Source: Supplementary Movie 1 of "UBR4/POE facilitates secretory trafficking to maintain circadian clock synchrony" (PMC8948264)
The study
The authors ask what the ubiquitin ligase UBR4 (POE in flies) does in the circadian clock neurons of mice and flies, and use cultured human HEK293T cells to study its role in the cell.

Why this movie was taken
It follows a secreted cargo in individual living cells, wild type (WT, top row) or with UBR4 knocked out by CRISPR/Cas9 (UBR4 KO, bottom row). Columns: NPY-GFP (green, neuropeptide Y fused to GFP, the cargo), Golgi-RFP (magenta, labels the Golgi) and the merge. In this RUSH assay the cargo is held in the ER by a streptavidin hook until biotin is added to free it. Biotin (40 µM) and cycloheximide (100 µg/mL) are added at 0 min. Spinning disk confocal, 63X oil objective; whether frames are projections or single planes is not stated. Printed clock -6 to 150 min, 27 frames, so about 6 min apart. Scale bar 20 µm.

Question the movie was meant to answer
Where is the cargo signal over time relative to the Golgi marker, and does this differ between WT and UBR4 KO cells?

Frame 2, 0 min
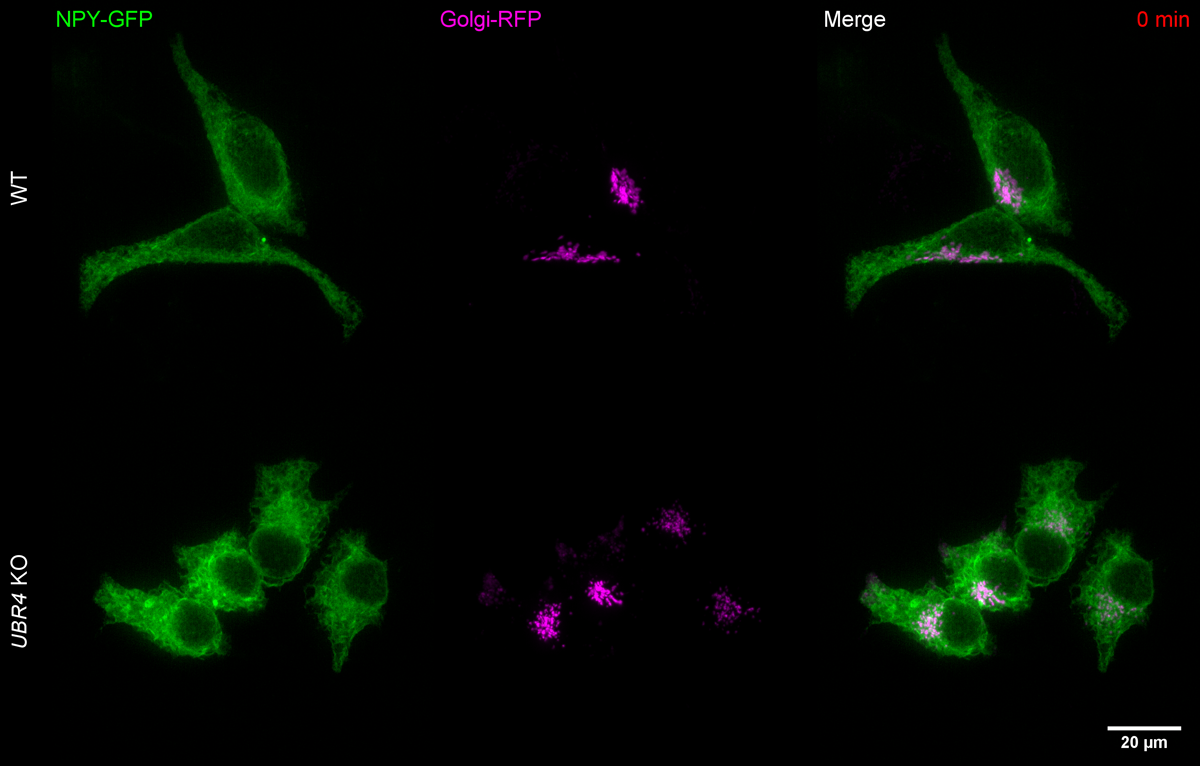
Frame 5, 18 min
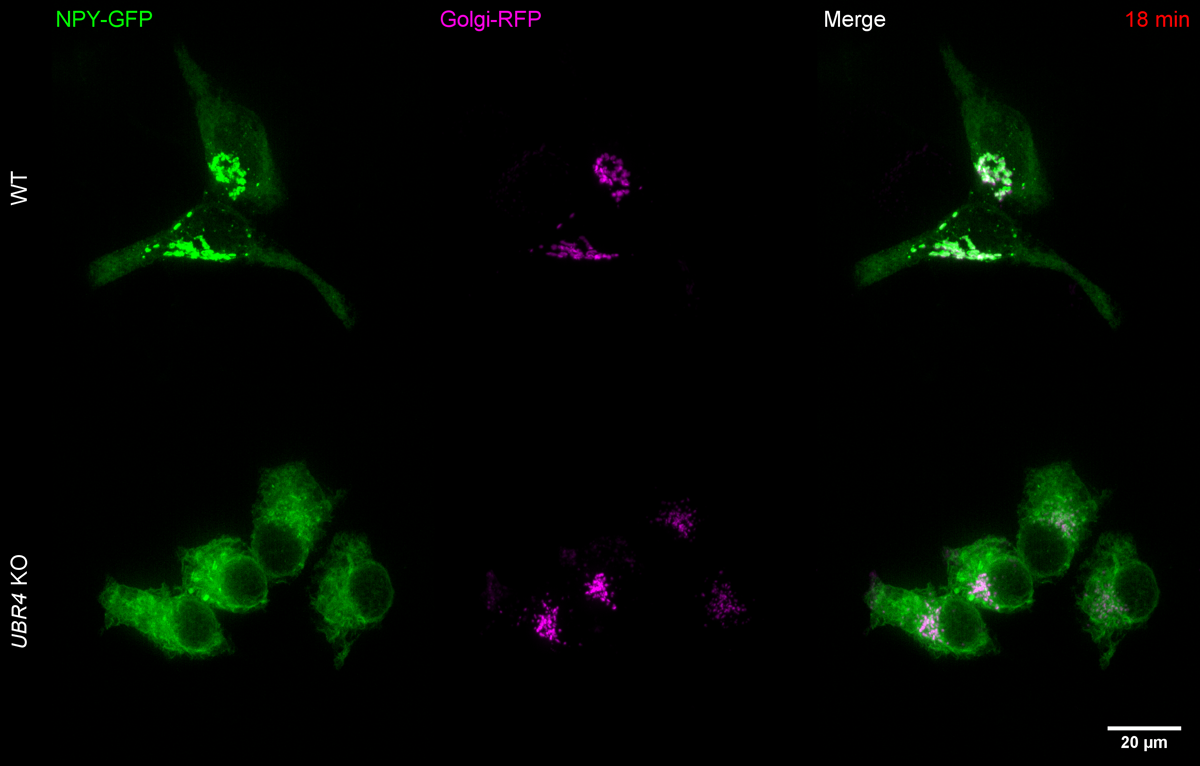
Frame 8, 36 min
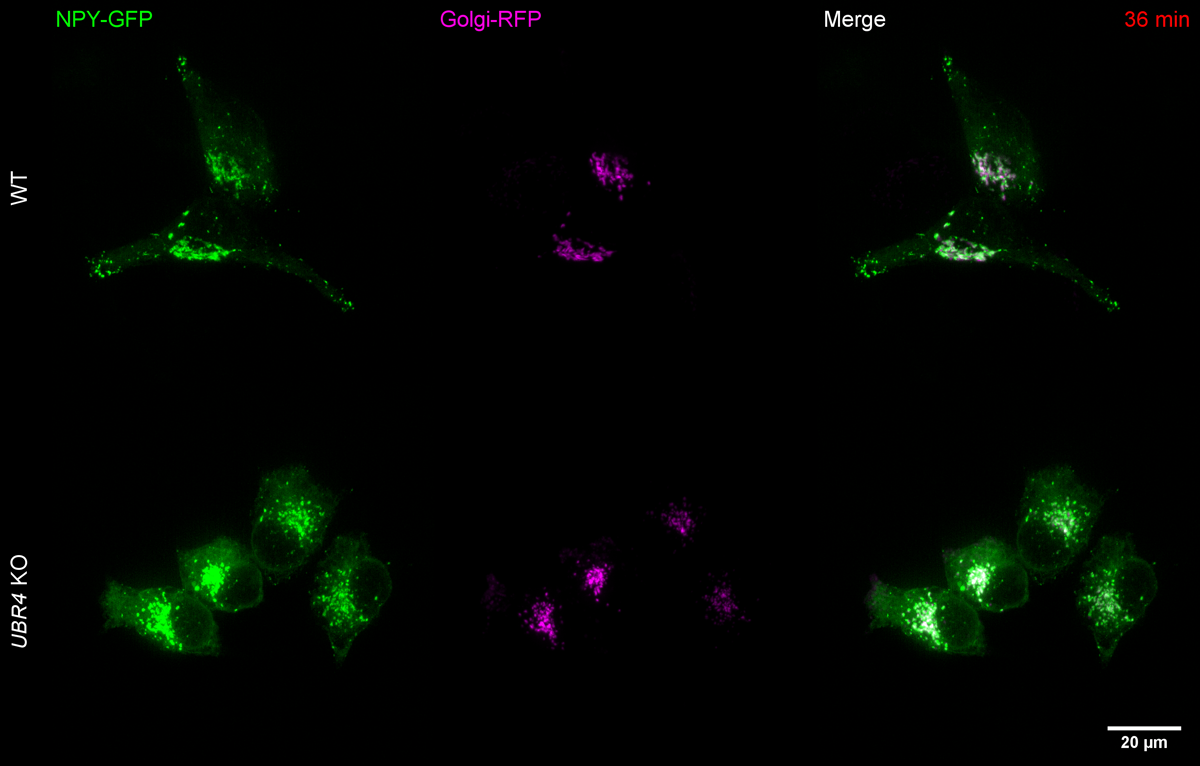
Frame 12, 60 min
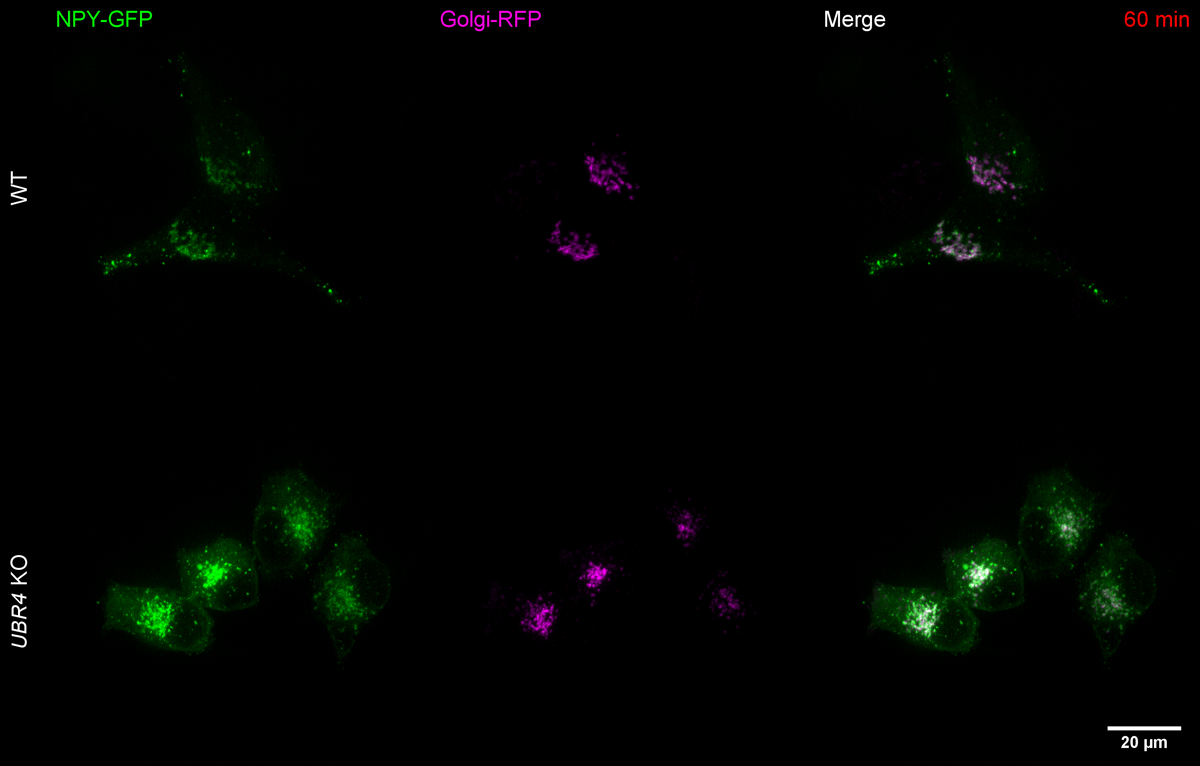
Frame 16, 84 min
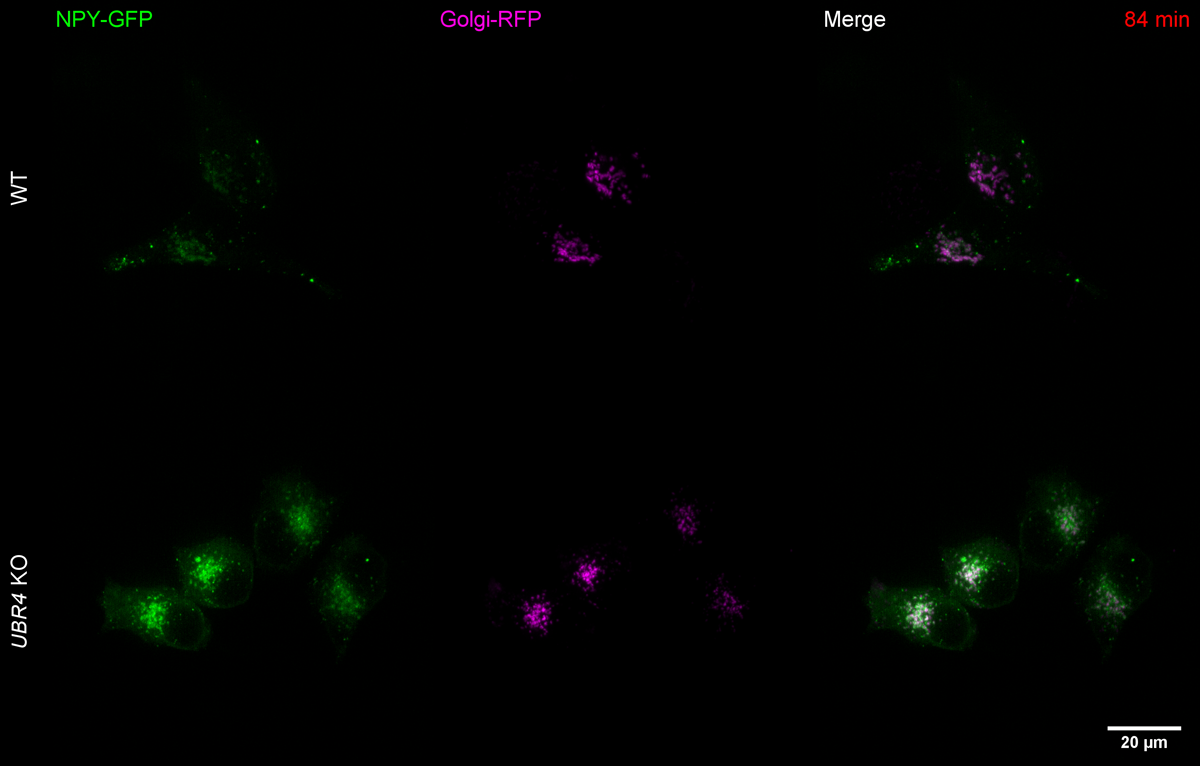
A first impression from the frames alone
Knockout cargo passes through a widely scattered dot stage that WT barely shows on the way in. Seen: in WT, most cargo is already on the continuous Golgi at 12-18 min, with a few outlying spots. In KO cells, above all the right-hand one, many bright dots spread across the cytoplasm as Golgi filling begins, many lack obvious Golgi-RFP, and they thin only by about 60 min. Inference: cargo may pause in ER exit sites or the ER-Golgi intermediate compartment, so carrier delivery could be slowed as well as started late. Alternatives are a more dispersed Golgi in these cells, early post-Golgi carriers, or a similar WT stage missed between 6 and 12 min.

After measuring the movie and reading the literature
Scattered cargo dots in two knockout cells
When a trapped cargo protein is released, two of four cells lacking UBR4 show a cloud of dots around the Golgi that is less obvious in the two normal cells, but what the dots are and whether losing UBR4 causes them cannot be told from this movie.

What cannot be tested comes first. No ER exit site or intermediate-compartment marker was imaged, dots cannot be followed at 6-min intervals, there is no second movie, and there are 2 wild-type and 4 knockout cells. Cause and dot identity therefore stay open.

What is seen: after biotin, NPY-GFP leaves the ER and fills the Golgi, between 6 and 12 min in both wild-type cells and between 18 and 24 min in all four knockouts. In 2 of 4 knockouts (third and right-hand), a cloud of round dots appears in the frame in which the Golgi begins to fill. Dots outside the Golgi mask rise from 10 to 24 and from 9 to 16, remain at about 16-34 through frame 10, and fall to the detector's floor by about 72-84 min. The other two knockouts have 6-10 in the first two filling frames.

'Wild type barely shows it' is too strong: at the matched stage the two WT cells have 11-18 outside dots, including large blobs beside the lower nucleus. Dot signal is 2.5-4.8% of cell GFP in the two dotted cells, 0.9-2.2% in WT and 0.6-1.8% in the other knockouts. Nor do the dots simply lack Golgi: counting all dots, 30-52% in the dotted cells carry Golgi-RFP, against 12-27% with rotated RFP. WT dots lack it at least as often.

My reading is a mixture of normal ER-to-Golgi transit dots and outlying Golgi pieces (about 55%). Several measurements go against a scattered Golgi alone: its RFP is not more spread in the dotted cells than in WT, piece counts overlap with the lower WT cell, the knockout with many pieces has few early dots, and cargo extends beyond the RFP.

Slowed delivery (about 10%) is untested and runs against the paper, which reports faster ER-to-Golgi transport in fixed knockout cells for two cargos; its fixed knockout cells at 15 and 30 min show a compact granular Golgi. The shared late onset could come from medium-exchange timing (inference).

Fig. 6j prints two of these frames, without comment. Dotted RUSH cargo at ER exit sites is known in ordinary cells (PMC7390636). What is left as new is its prominence in two knockout cells. Deciding test: Sec31A, ERGIC-53 and GM130 markers, imaging every few seconds, biotin added to both genotypes at one time.

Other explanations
1) UBR4 loss slows delivery, with cargo pausing in ERES/ERGIC: about 10%. For: dots without RFP at the first ER-exit frame; population lasts about 40-50 min; GFP extends beyond RFP. Against: early in 2 of 4 KO cells only; a population can persist while the ER empties; paper's fixed cells show faster KO ER-to-Golgi transport at 15 min for NPY and GPI. Needed but not possible here: ERES/ERGIC markers and tracking.
2) Pre-scattered Golgi alone: about 15%; evidence against it given above.
3) Early post-Golgi carriers or retained cargo vesicles: about 12%, more likely after frame 8. For: ring-like dots in frames 9-10; the paper's late GPI-GFP vesicles. Against in frame 6: dots coincide with first Golgi filling. WT bright-signal radius expands from 4.7 to 11.6 and 7.2 to 15.2 um (frames 4-8), while KO4 goes 6.2 to 5.7 and KO3 4.8 to 5.1 (frames 6-8). The KO values include some ER, and WT cells have long processes, so this is only suggestive.
4) Cell-shape, sampling or display artefact for the WT/KO difference: about 8%. WT cells are elongated; onset may fall differently within a 6-min gap. No jump at frames 5-6 (shift 1 px or less, correlation 0.92).
The KO delay itself may come from medium exchange at different times in different chambers (inference; all 4 KO cells start together).

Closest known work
Nearest: PMC7390636 (opened, passages): RUSH cargo in COPII-marked puncta at ER exit sites and leaving in punctate carriers in ordinary cells; same look, with ER/COPII markers, no UBR4 or NPY. Left as new: only that two UBR4 KO cells show such dots prominently, with unknown identity.
PMC8948264 (source, opened): same movie; faster ER-to-Golgi, slow Golgi exit, altered Golgi; no incoming dots described.
PMC6249397 (opened, passages): PAQR3 loss reduces ER-to-Golgi RUSH transport; the type of effect inferred, different gene.
PMC4406126 (opened, passages): GMAP-210 loss slows early traffic with fewer peripheral pre-Golgi spots.
PMC12218103 (opened, passages): TUG loss alters Golgi and speeds ER-to-cis-Golgi flux with fewer peripheral ERGIC spots; resembles the source's fixed-cell result.
Not opened, abstract only: PMC6616279, PMC12237403.

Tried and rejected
Plain difference-of-Gaussians dot counts scored ER texture and edges before biotin (45-99 outside 'dots' per cell in a check, frames 1-3), so were replaced by a contrast and shape criterion. Cell splitting failed in some frames; frame-6 outlines were shifted by measured drift. The mask-based RFP test was biased, so all dots were retested against rotated RFP; this weakened both 'dots lack Golgi' and 'dots are Golgi'. My earlier pre-scattered-Golgi explanation was tested and narrowed. Half-max dot size overlaps between genotypes (0.69-1.42 um). A check gave no output; rerun as a check. Tracking not attempted at 6-min spacing.

